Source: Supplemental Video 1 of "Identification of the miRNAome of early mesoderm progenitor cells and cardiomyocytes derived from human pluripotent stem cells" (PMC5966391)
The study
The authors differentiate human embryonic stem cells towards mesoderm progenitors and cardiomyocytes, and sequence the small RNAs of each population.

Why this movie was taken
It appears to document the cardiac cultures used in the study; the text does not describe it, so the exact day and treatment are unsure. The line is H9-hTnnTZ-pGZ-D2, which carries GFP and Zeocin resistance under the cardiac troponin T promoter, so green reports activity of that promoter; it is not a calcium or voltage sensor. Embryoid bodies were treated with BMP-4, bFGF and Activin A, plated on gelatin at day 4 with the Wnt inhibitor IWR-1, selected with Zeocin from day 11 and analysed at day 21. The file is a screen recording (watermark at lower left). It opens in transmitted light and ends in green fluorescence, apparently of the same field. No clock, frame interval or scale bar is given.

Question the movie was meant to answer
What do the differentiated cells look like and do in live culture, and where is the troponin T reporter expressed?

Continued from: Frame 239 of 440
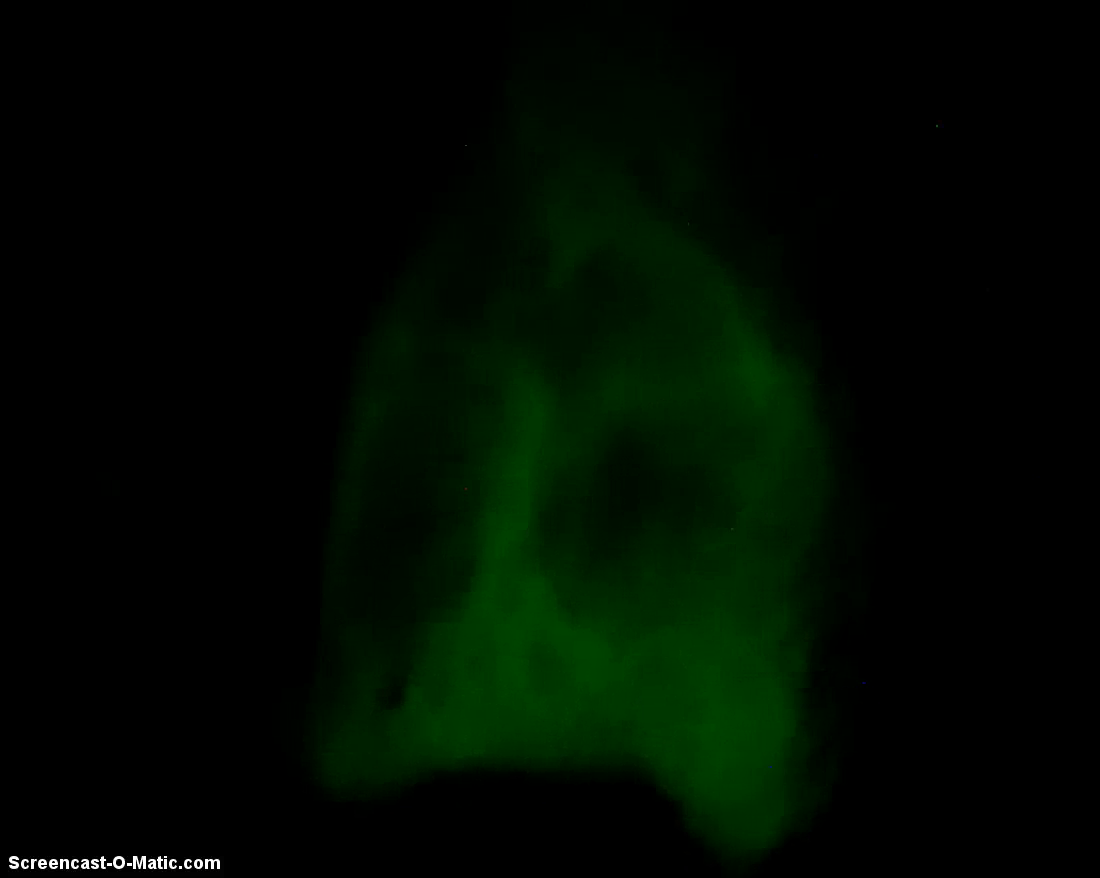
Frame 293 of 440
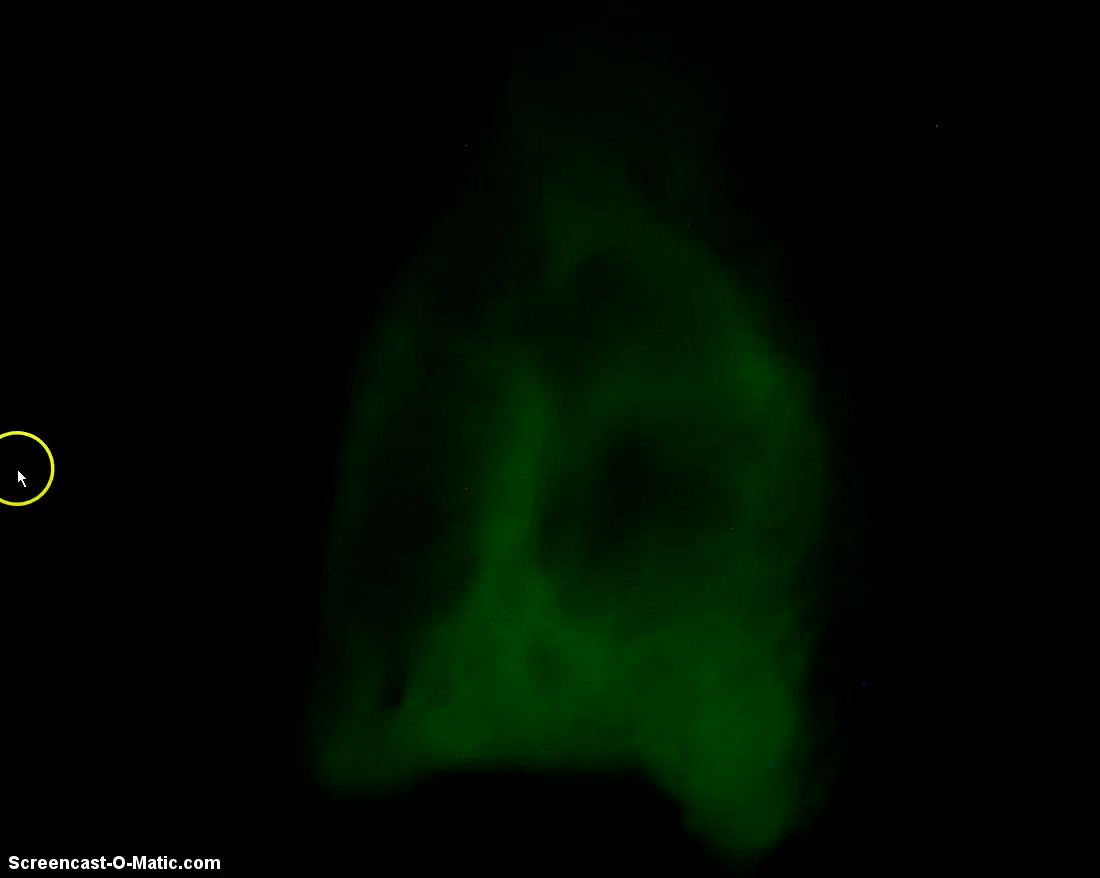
The embryoid body keeps beating steadily, with two contractions at frames 250–253 and 277–281. In each, the border with the bare patch rises, the bright strip broadens, the small dim pocket in the lower mass blurs out and the dim zone beside the core shrinks by about a third; in each the tissue is close to its diastolic shape within eight or nine frames. Intervals of 28 and 27 frames, after 31 before, show that fluorescence excitation has not visibly slowed or stopped the pacemaker.

The neighbouring tissue's rhythm continues alongside. The mass is pushed away from that flank at frames 257–259, just after the first of these beats, and a weaker push seems to overlap the relaxation of the second at frames 282–284. These are again about 25 frames apart. Because the main interval is only slightly longer here, the two rhythms drift past each other slowly, and their temporary closeness should not be read as coupling.

GFP keeps the same distribution and fades a few per cent more, as a stable reporter under illumination would. The tissue returns to the same outline after each beat, so it is not in contracture.

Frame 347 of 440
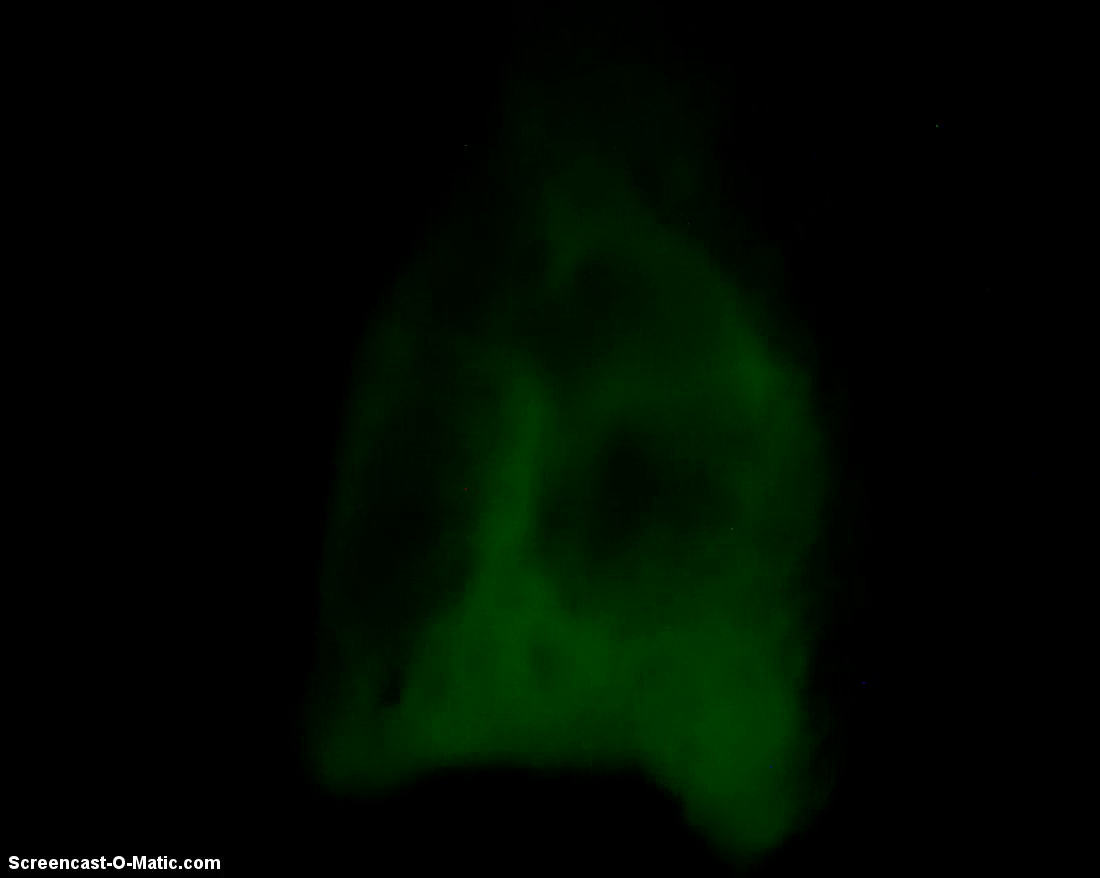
The embryoid body beats twice more, at frames 308–311 and 340–343, about 31 and 32–34 frames after the preceding beats. Its pacemaking is therefore continuous through the fluorescence recording so far, with intervals of 27–34 frames. The GFP-bearing tissue shortens as before: the border with the bare patch rises, the lower lobe is drawn up and bulges outward, the strip broadens and the dim zone shrinks. The first beat has mostly relaxed by frame 317; the second starts with a small partial rise at frames 340–342, peaks at 343 and is still completing its return at frame 347.

The push from the neighbouring tissue recurs at frames 305–307 and 330, again 24–25 frames apart. It comes directly before the first of these beats but 10–13 frames before the second. That changing lead shows that it does not trigger the main beat in any fixed way, as expected of two pacemakers joined by force rather than by current.

The deformation matches earlier beats, as expected if excitation recruits the same troponin T-expressing muscle. GFP brightness stays similar through each beat, reporting muscle location rather than calcium.

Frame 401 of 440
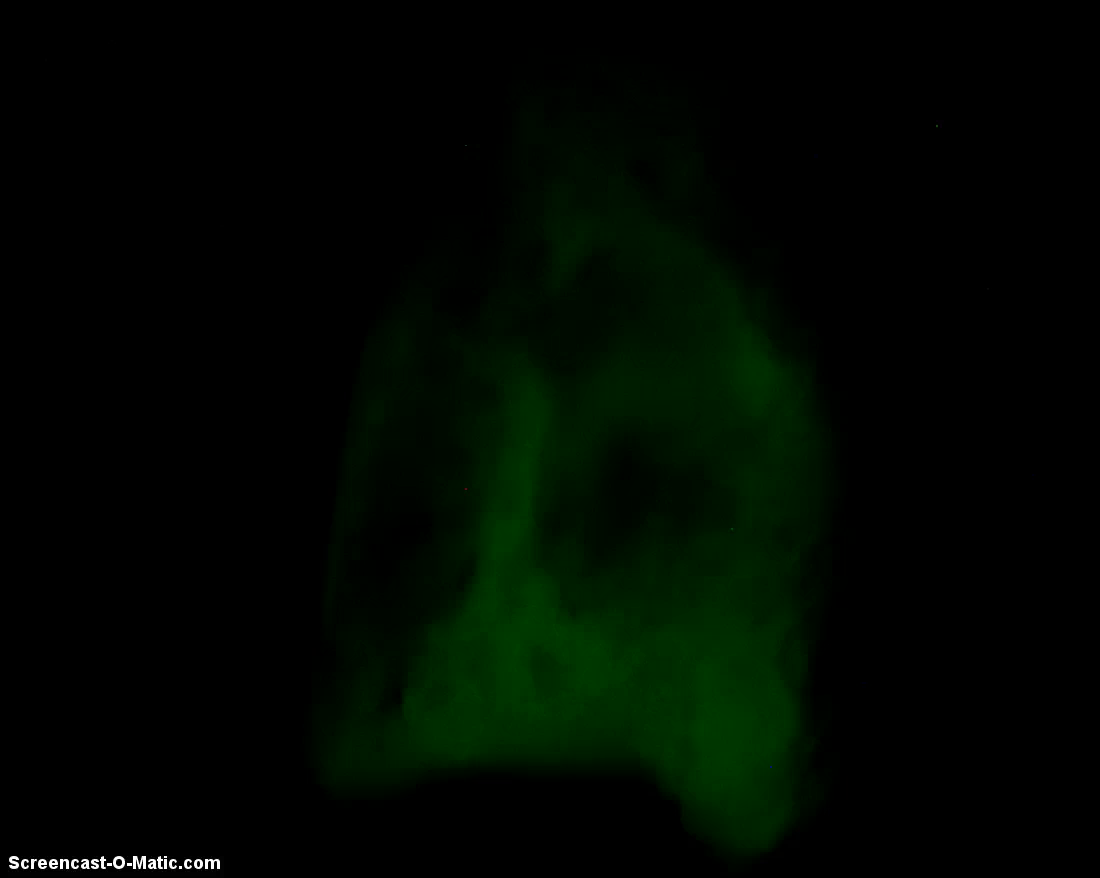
The embryoid body finishes relaxing, beats once at frames 358–359 and then shows no further contraction through frame 401. The beat comes only about 15 frames after the peak at frame 343, half the usual cycle. The neighbouring tissue's push is cut short too, coming at frame 368 only 16–17 frames after one at 351–354. Both rhythms break together where the GFP signal falls by about a sixth in a single frame, between 354 and 355, so the recording was probably paused or edited there. An early beat need not be assumed, and photobleaching or promoter shutdown cannot explain so abrupt a step; excitation, exposure or encoding must have changed.

After the beat the border with the bare patch regains most of its drop by frame 366 and creeps through the rest until about frame 398, more slowly than after earlier beats. With 27–34-frame cycles a beat was due around frames 385–392. None appears, although the neighbouring tissue's push at frames 395–397 shows that the picture was still live. The dominant pacemaker may have skipped, or its impulse failed to spread, but another gap in the recording remains possible.

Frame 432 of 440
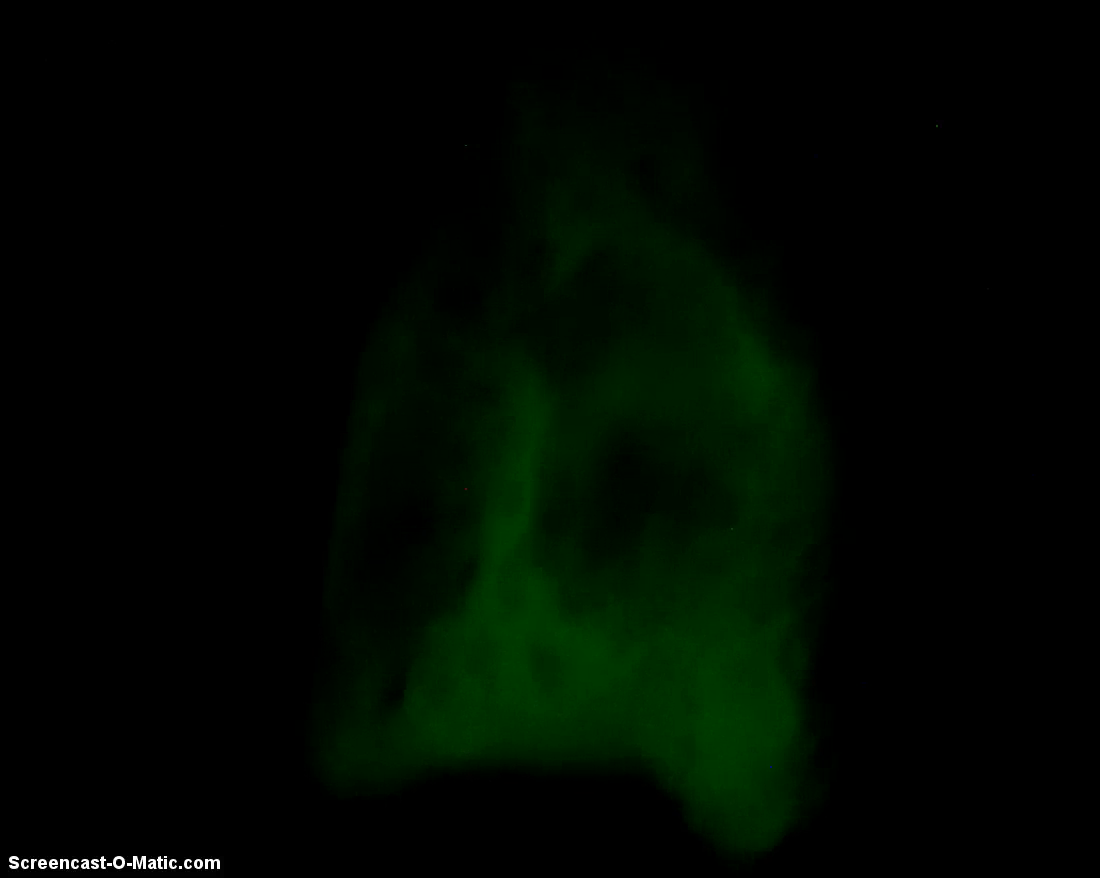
The embryoid body beats again at frames 420–424. At frames 420–422 the GFP-bearing tissue is partly shortened, and at 423–424 it reaches its peak: its border with the bare patch and the lower lobe have risen, the core's strip is broader, and the small dim pocket is blurred, probably squeezed or carried out of focus. By frame 428 most of the shape is back; by frame 432 the tissue is close to rest.

This beat follows the last by about 62 frames, roughly twice the usual 27–34, and no contraction appears in between. One missed beat is the simplest reading. In cardiac tissue that can happen when a pacemaker's impulse fails to reach the muscle, and the next impulse then arrives on time. The neighbouring tissue's push, 28 frames after its previous one at frame 395, did not lengthen in the same way, which argues against stretched playback. A single occurrence in a recording with at least one break is weak evidence of a true conduction failure.

The twitch has its usual form, so the troponin T-expressing muscle still contracts and relaxes at the end; GFP has not faded noticeably since the step at frame 355.

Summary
Human embryonic stem cells have built a thick embryoid body whose cardiomyocytes contract together as a linked tissue. Transmitted light shows five main beats, at about frames 32–33, 67–68, 100–101, 136 and 170–171; the relaxation seen by frame 7 implies another near the opening. Each stroke takes one or two frames: the border with the bare patch rises, the flanks spread and the core's seam closes. Most of the shape returns within about six frames. This fits rapid calcium release followed by slower clearance, with one pacemaker entraining the mass; none of these was measured.

A second rhythm comes from the side. The neighbouring dense tissue swings toward the embryoid body at frames 5, 32, 60, 88, 116 and 145, every 27–29 frames, out of step with the main beat.

From frame 184, GFP marks troponin T promoter activity throughout much of the main mass. It contracts near frames 193, 222–227, 250–253, 277–281, 308–311, 340–343, 358 and 420–424. Up to frame 354 the intervals are 27–34 frames; the recording probably breaks at frame 355, where the signal drops by a sixth at once, and one beat seems to be missing before frame 420.

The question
The movie answers the question partly. The differentiated cells form a dense, walled mass bordered by elongated cells and flat sheets, and the mass beats rhythmically without visible stimulation (frames 32–36, 67–70, 100–104, 136–142 and 170–177). Frame 184 shows the reporter in the lower mass, opposite lobe, core strip and, more faintly, the arch, neck and flanking wall, while the surrounding sheets and the neighbouring dense tissue are dark. Repeated contractions from frame 191 to 424 occur in this GFP-bearing tissue, a clear link between promoter activity and beating structure. Widefield blur prevents assigning GFP to single cells. Without a clock or scale, true rate and speed remain unknown, as do culture day, subtype and purity.

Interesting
1. Two rhythms coexist in touching tissues. In transmitted light the main mass beats every 33–36 frames and the neighbouring tissue swings every 27–29, and the lag from each main beat to the next swing shrinks from about 27 to 8–9 frames, so neither drives the other. The swings continue in fluorescence, about every 24–25 frames up to frame 354, against about 30 for the main beat. Confidence in two uncoupled pacemakers is high. In other work, clusters of human embryonic stem-cell cardiomyocytes adopt one shared interval [PMC8178324], so a poorly conducting border probably separates these two. Calcium or voltage imaging and connexin 43 staining across the border would test this. Both cycles shorten by a similar fraction in fluorescence, which suggests a change of playback speed, although warming also speeds such cells [PMC10098744].

2. The swinging neighbour shows no detectable GFP. Muscle outside the field, a silenced reporter or signal below the recording's dark level could explain this; confidence in any one is low. If Zeocin was applied, its survival also questions selection completeness. A wider field, longer exposure and troponin T staining would decide.

3. GFP-rich tissue surrounds a dim zone whose outline shrinks by roughly 30–45% with contraction. It could be a chamber-like cavity or non-cardiac cells; the same region still absorbs light in frame 66, which argues against a simple clear lumen. The shrinkage is fairly secure, its identity is not. Light-sheet imaging with a fluid tracer and troponin T and stromal staining would decide.

